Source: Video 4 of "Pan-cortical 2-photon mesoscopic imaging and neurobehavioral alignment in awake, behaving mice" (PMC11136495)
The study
The authors develop head mounts, cranial windows and methods for imaging neurons across most of the mouse dorsal and lateral cortex, and align the images to a standard cortical area map and to behaviour.

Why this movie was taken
It is an example of the sensory mapping used to place area outlines on each mouse's cortex. One-photon widefield imaging of the calcium indicator GCaMP6s in excitatory neurons, dorsal mount; anaesthesia appears to be 2-3% isoflurane (stated for the companion Video 3, same mouse and day). Top left: pixelwise dF/F (grey), single trial, 50 Hz, played at 0.5x; baseline is the median of the 1 s before stimulus. A/P/L/R = anterior/posterior/left/right; red dashed outline S1b = right primary whisker barrel cortex. Top right: mouse with piezo whisker deflector at the left whisker pad, filmed in a different session. Mid-right: piezo command (five 100 ms forward sweeps, 5 Hz). Bottom: mean dF/F (%) inside the outline, 0-2 s; dashed vertical line at 1 s = stimulus onset. No scale bar. The opening frame is faded.

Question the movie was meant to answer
Does cortical fluorescence change around whisker deflection, and if so where and when?

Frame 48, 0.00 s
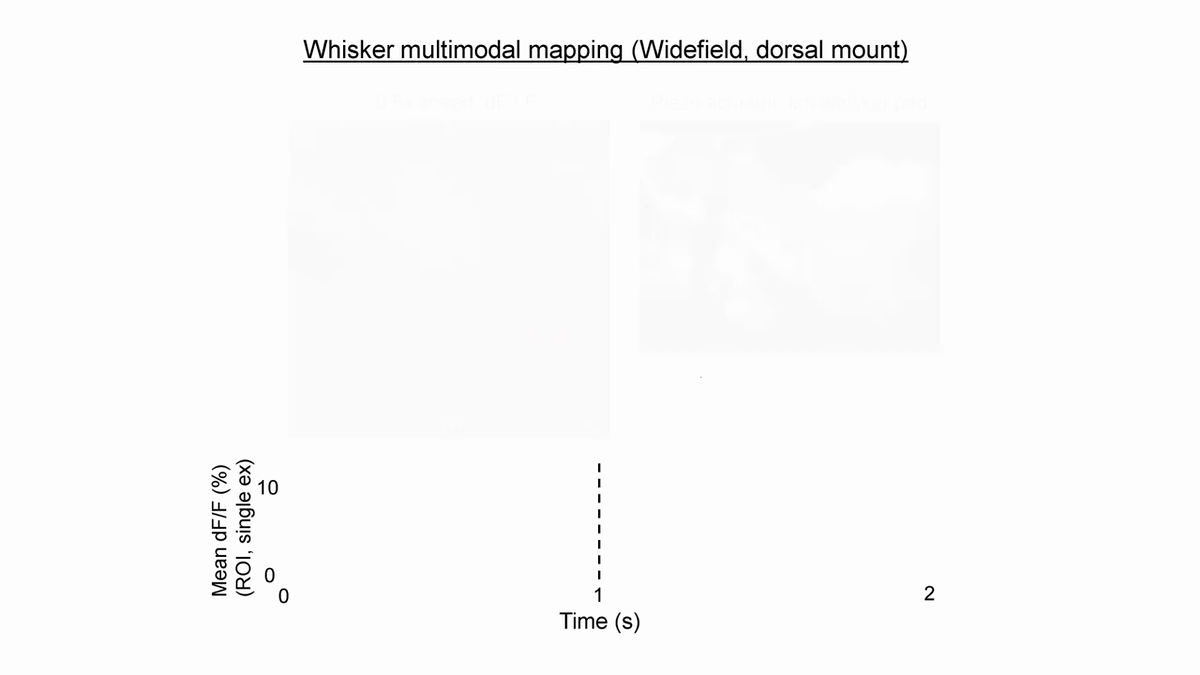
The mouse's whisker pathway is about to be tested from the face to the cortex, and nothing has yet been delivered to it. Deflecting a whisker bends mechanically sensitive trigeminal endings around its follicle. From other work, their spikes pass through the brainstem trigeminal nuclei, cross the midline, and reach the barrel cortex via the thalamic nucleus VPM within roughly 10 ms, which is why the left whiskers are paired with right S1b. There, excitatory neurons fire, calcium enters through voltage-gated channels, and GCaMP6s brightens. This sensor rises over tens to hundreds of milliseconds and decays more slowly, so five sweeps at 5 Hz may blur together. One-photon widefield pools somata, dendrites and axons, mostly superficial, and haemodynamics can contribute. Isoflurane probably suppresses movement and feedback activity but can leave slow spontaneous cortical waves, so a single-trial signal must be judged by its timing and place.

The cortex should now be in its pre-stimulus baseline: the plot holds no trace yet, and its onset line lies ahead at 1 s. The cortical image is faded almost to blank, so this frame cannot show whether the cortex is quiet or spontaneously active.

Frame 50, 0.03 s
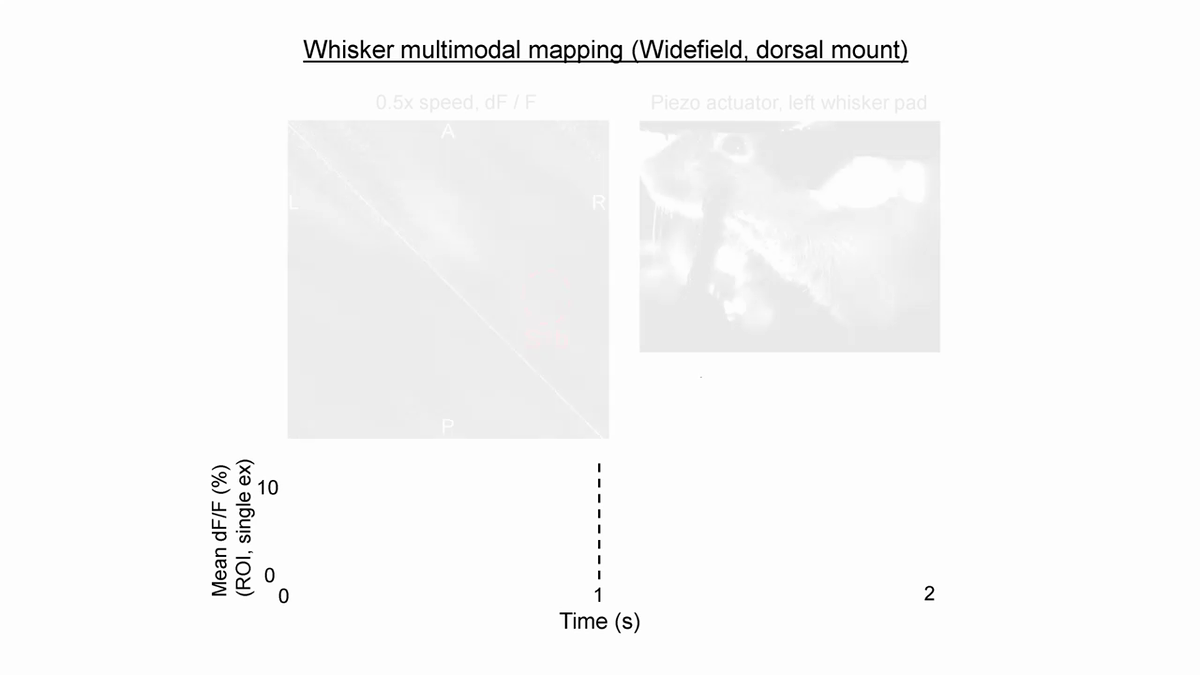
The cortex gives no evidence of a change in activity over these few hundredths of a second, and the whisker pathway is still undriven: no piezo command or S1b trace has been drawn, and stimulus onset is still ahead. The cortical image gains contrast together with the mouse picture and the labels, so this is the movie fading in and not calcium entering neurons.

The S1b outline is now faintly visible in the posterior right cortex, the hemisphere expected to receive input from the left whiskers. No separate brightening can be made out inside it. Faint oblique bands cross the field, along with a thin straight line running from anterior left to posterior right. The line does not follow the anterior-posterior midline expected between the hemispheres and is probably an image artefact. The bands could include spontaneous activity under anaesthesia, but at this contrast they cannot be told from display distortion.

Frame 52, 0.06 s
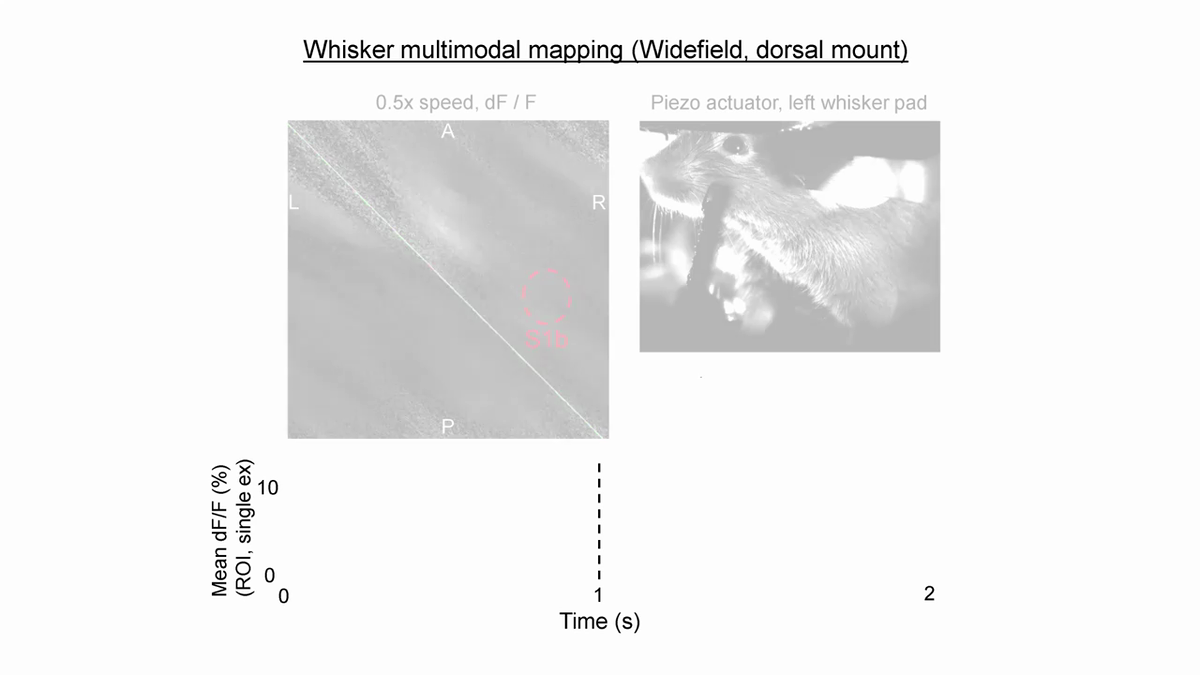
The cortex still shows no activity change that can be separated from the fade-in, and the whisker pathway remains undriven: there is no piezo command or S1b trace yet, and onset lies ahead. Inside the S1b outline the signal is even and matches its surroundings, as expected if barrel neurons are not firing together, though the plot is needed to confirm this.

The clearer picture favours distortion as the source of the oblique bands. Grainy texture, probably noise from areas with little fluorescence beyond the exposed cortex, is drawn out along the same diagonal as the straight line, as if the image were sheared. The undistorted outline may therefore not lie over true S1b tissue in this frame. A paler patch in the anterior part of the field was already present and has only gained contrast. It could be higher spontaneous calcium under isoflurane, but it cannot be assigned to a cortical area here.

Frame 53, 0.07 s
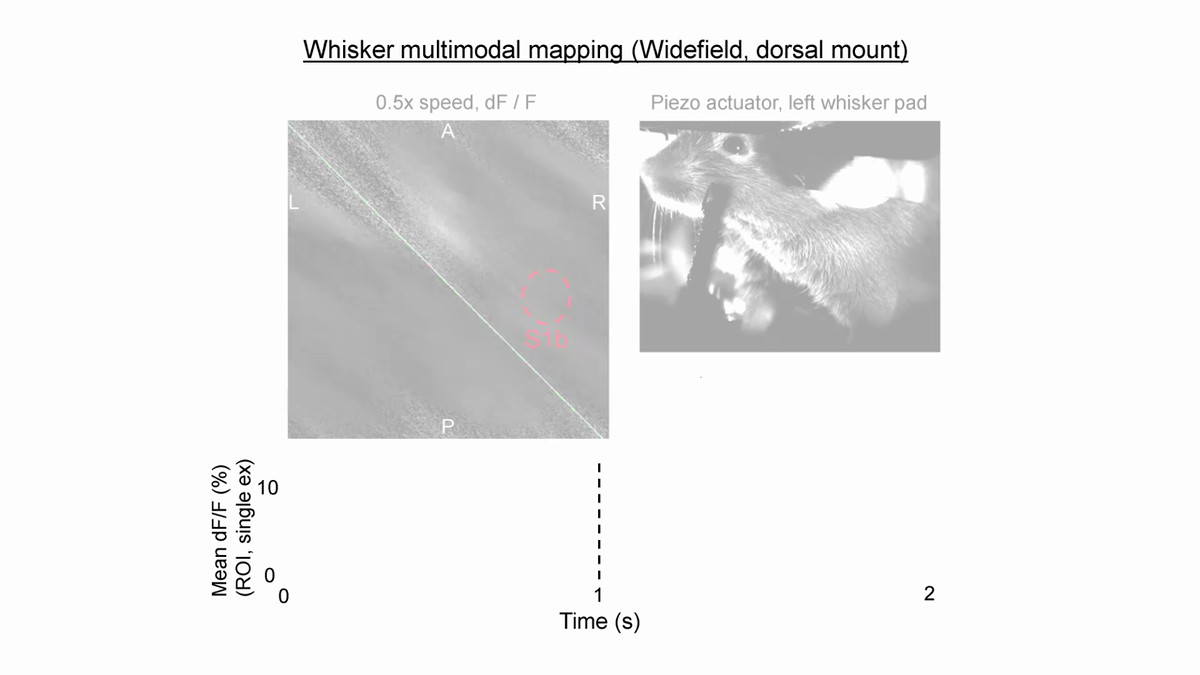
The cortex shows no resolvable change in activity, and the whisker pathway is still undriven, with no piezo command or S1b trace drawn. Even if the recording were running, one step at half speed would cover about 17 ms, less than one 20 ms camera interval and too brief for much of a GCaMP6s rise; with no trace advancing, it may not be running at all. The whole cortical image darkens together with the mouse picture as the fade-in continues, so the darkening needs no fall in neuronal activity to explain it, although a small one could be hidden.

The tissue inside the S1b outline remains as even as its surroundings, consistent with no synchronous barrel-cortex response before the stimulus. The paler anterior patch keeps its place and shape and only gains contrast. It shows no spread that would mark a travelling spontaneous wave, though this interval is too short to exclude one, and the apparent shear still prevents assigning it to an area.

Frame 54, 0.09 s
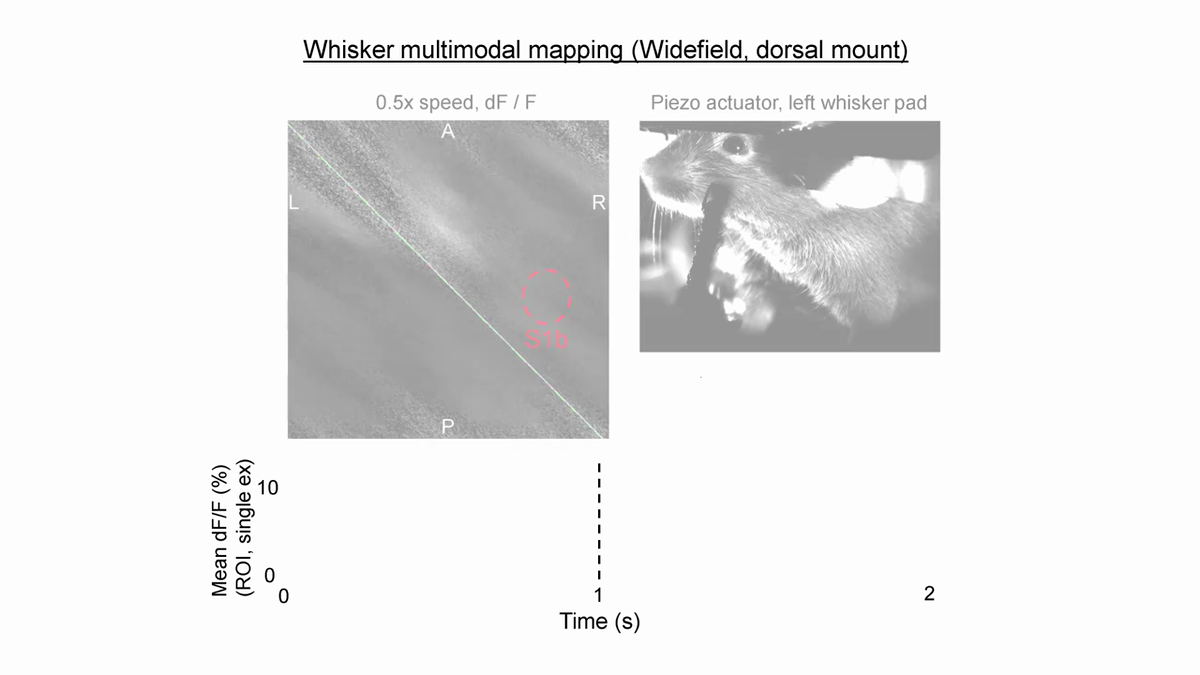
The cortex shows no new activity, and the whisker pathway remains undriven: no piezo command or S1b trace has appeared. The tissue inside the S1b outline stays as even as its surroundings, and the paler anterior patch keeps its position and extent, gaining only the contrast that the mouse picture gains too.

This stillness is weak evidence of a quiet cortex. If the recording were running at half speed, the frames shown so far would cover only about 0.1 s, roughly five camera frames, and with no trace drawn it is probably held still during the fade-in. Slow waves under isoflurane usually develop over hundreds of milliseconds, so the patch could still be part of one.

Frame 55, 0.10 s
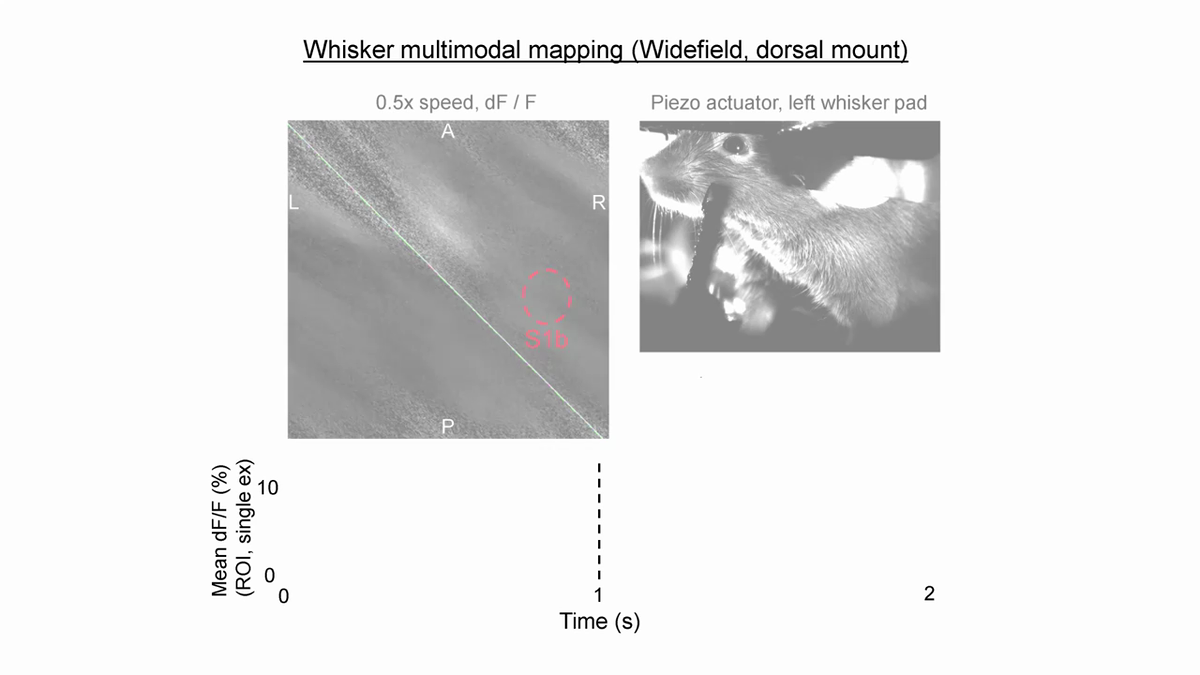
The cortex shows no resolvable change in activity, and the whisker pathway is still undriven, with no piezo command or S1b trace drawn. The tissue inside the S1b outline stays as even as its surroundings, and the paler anterior patch neither spreads nor moves. Both gain only the contrast that the mouse picture gains with the fade-in.

If each pixel is compared with its own median over the second before the stimulus, even grey should mean calcium near that tissue's usual pre-stimulus level, not silent neurons. The apparent shear means the tissue under the outline may not be S1b, so this cannot be taken as the barrel-cortex level. A paler patch could then be tissue briefly above its own median, as in a spontaneous fluctuation under isoflurane, but haemodynamics, noise or an uneven baseline could also produce it, and it cannot be assigned to an area.

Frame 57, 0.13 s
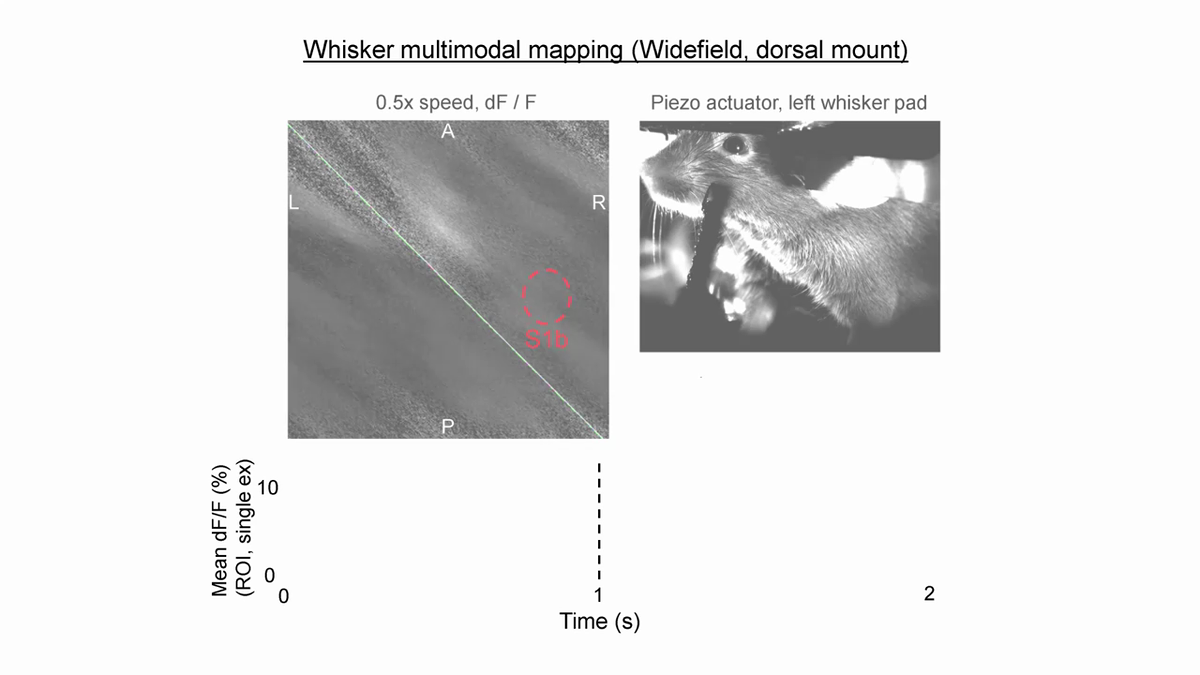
The cortex shows no activity change that can be separated from the fade-in, and the whisker pathway is still undriven, with no piezo command or S1b trace drawn. The tissue inside the S1b outline stays as even as its surroundings, and the paler anterior patch keeps its place and extent while the mouse picture darkens in step.

A second, weaker pale strip is now clearer near the left edge, across the diagonal line. Paired activity in the two hemispheres is common in spontaneous cortical fluctuations, because callosal axons and shared subcortical input couple them. That reading is not safe here: noisy tissue-free texture flanks the anterior part of the line, so it may be a wrapped image edge, and areas facing each other across it need not be neighbours or mirror partners.

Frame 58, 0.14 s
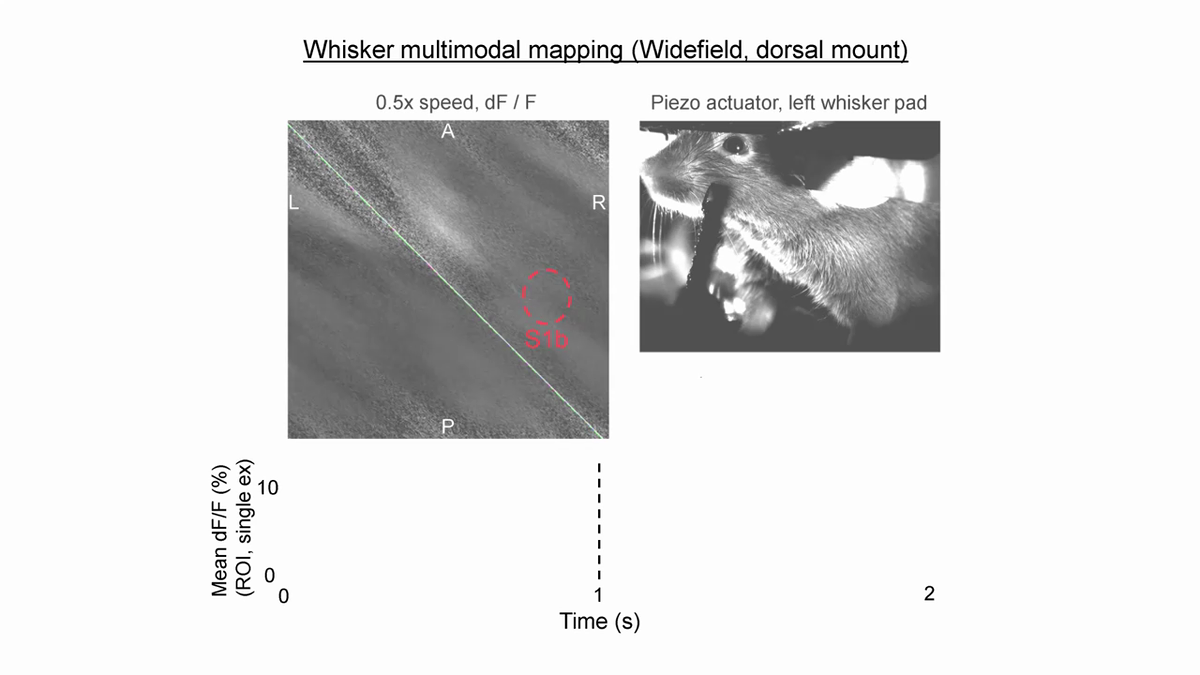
The cortex shows no resolvable change in activity, and the whisker pathway is still undriven: no piezo command or S1b trace has been drawn. The tissue inside the S1b outline stays as even as its surroundings. The paler anterior patch and the weaker strip across the diagonal line keep their shapes, and everything darkens slightly along with the mouse picture as the fade-in continues.

The fine grain also appears to keep its pattern while its contrast rises. Photon and camera noise should be redrawn with every new exposure, so this is probably one recording frame held still. If so, the steadiness of the patch says nothing about whether spontaneous calcium activity under isoflurane is spreading or fading, and these frames amount to a single look at the pre-stimulus cortex, not repeated evidence that it is quiet.

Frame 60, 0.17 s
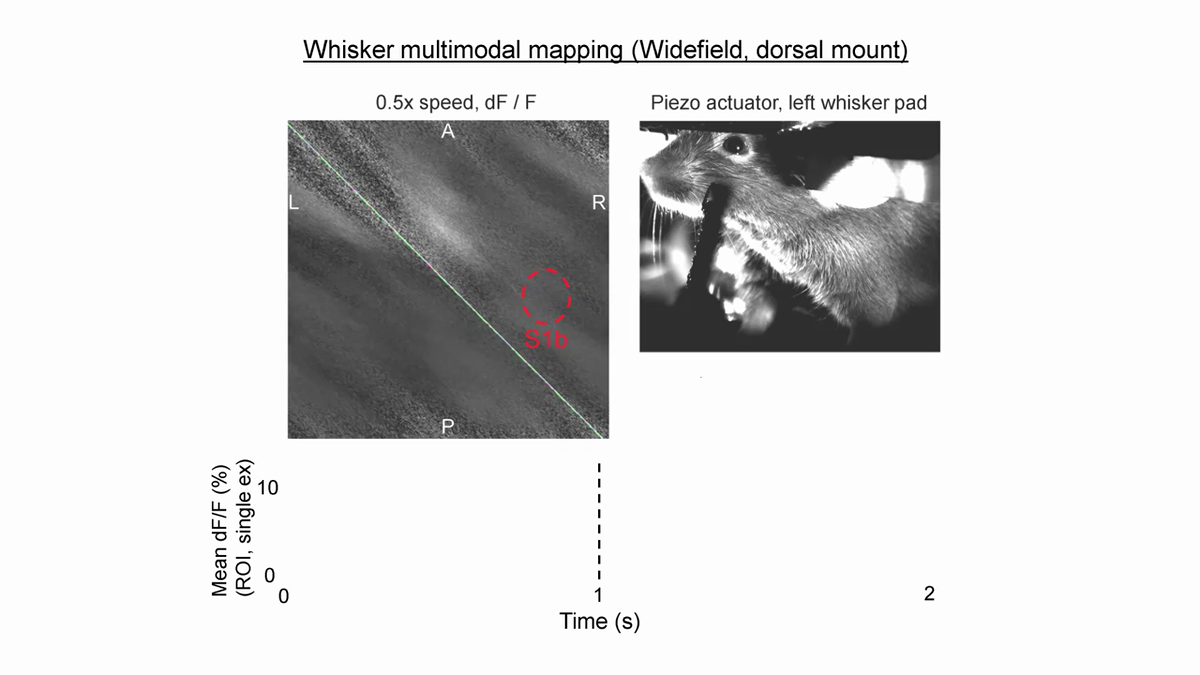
The cortex again shows no activity change that can be separated from the fade-in, and the whisker pathway is still undriven, with no piezo command or S1b trace drawn. The paler anterior patch and the weaker strip across the diagonal line keep their shapes. The tissue inside the S1b outline darkens with its surroundings, by about as much as the shadows in the mouse picture, so this is not a fall in calcium.

At this fuller contrast the outlined tissue is still no paler than the cortex around it, while the patch stands out more clearly. If the patch is neural, spontaneous activity under isoflurane is probably uneven across the cortex before any whisker moves, so a pale area alone will not identify a sensory response. A whisker-driven signal would have to rise after onset and be strongest in the contralateral barrel field.

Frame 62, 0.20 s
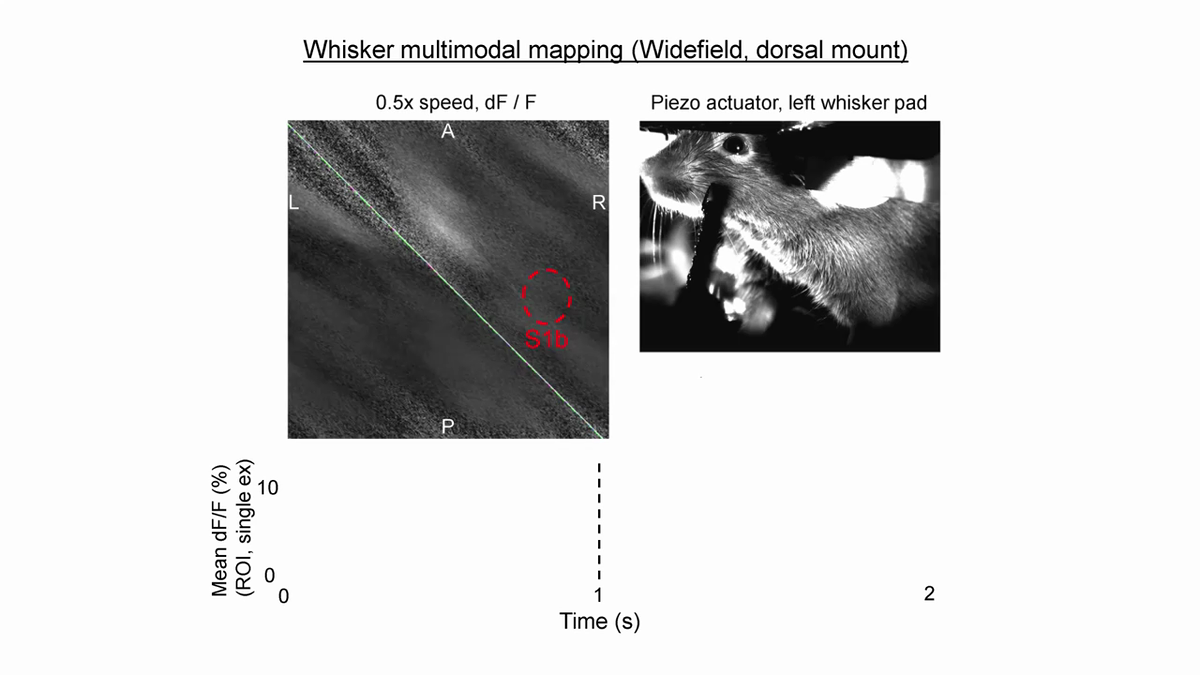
The cortex shows no activity change separable from the fade-in, and the whisker pathway is still undriven, with no piezo command or S1b trace drawn. The tissue inside the S1b outline darkens with the cortex around it and with the shadows in the mouse picture, while the paler anterior patch and the weaker strip across the diagonal line keep their shapes.

The mouse's shadows are now almost black, so the fade is probably nearly over, and later brightness changes confined to the cortex can be read more directly as fluorescence. Dark grey across most of the cortex does not mean silent neurons: in a signal measured against each pixel's own pre-stimulus median, it may simply be the level near zero change, though without a grey scale this cannot be fixed. The S1b trace, once drawn, should show whether barrel-cortex calcium is near that baseline.

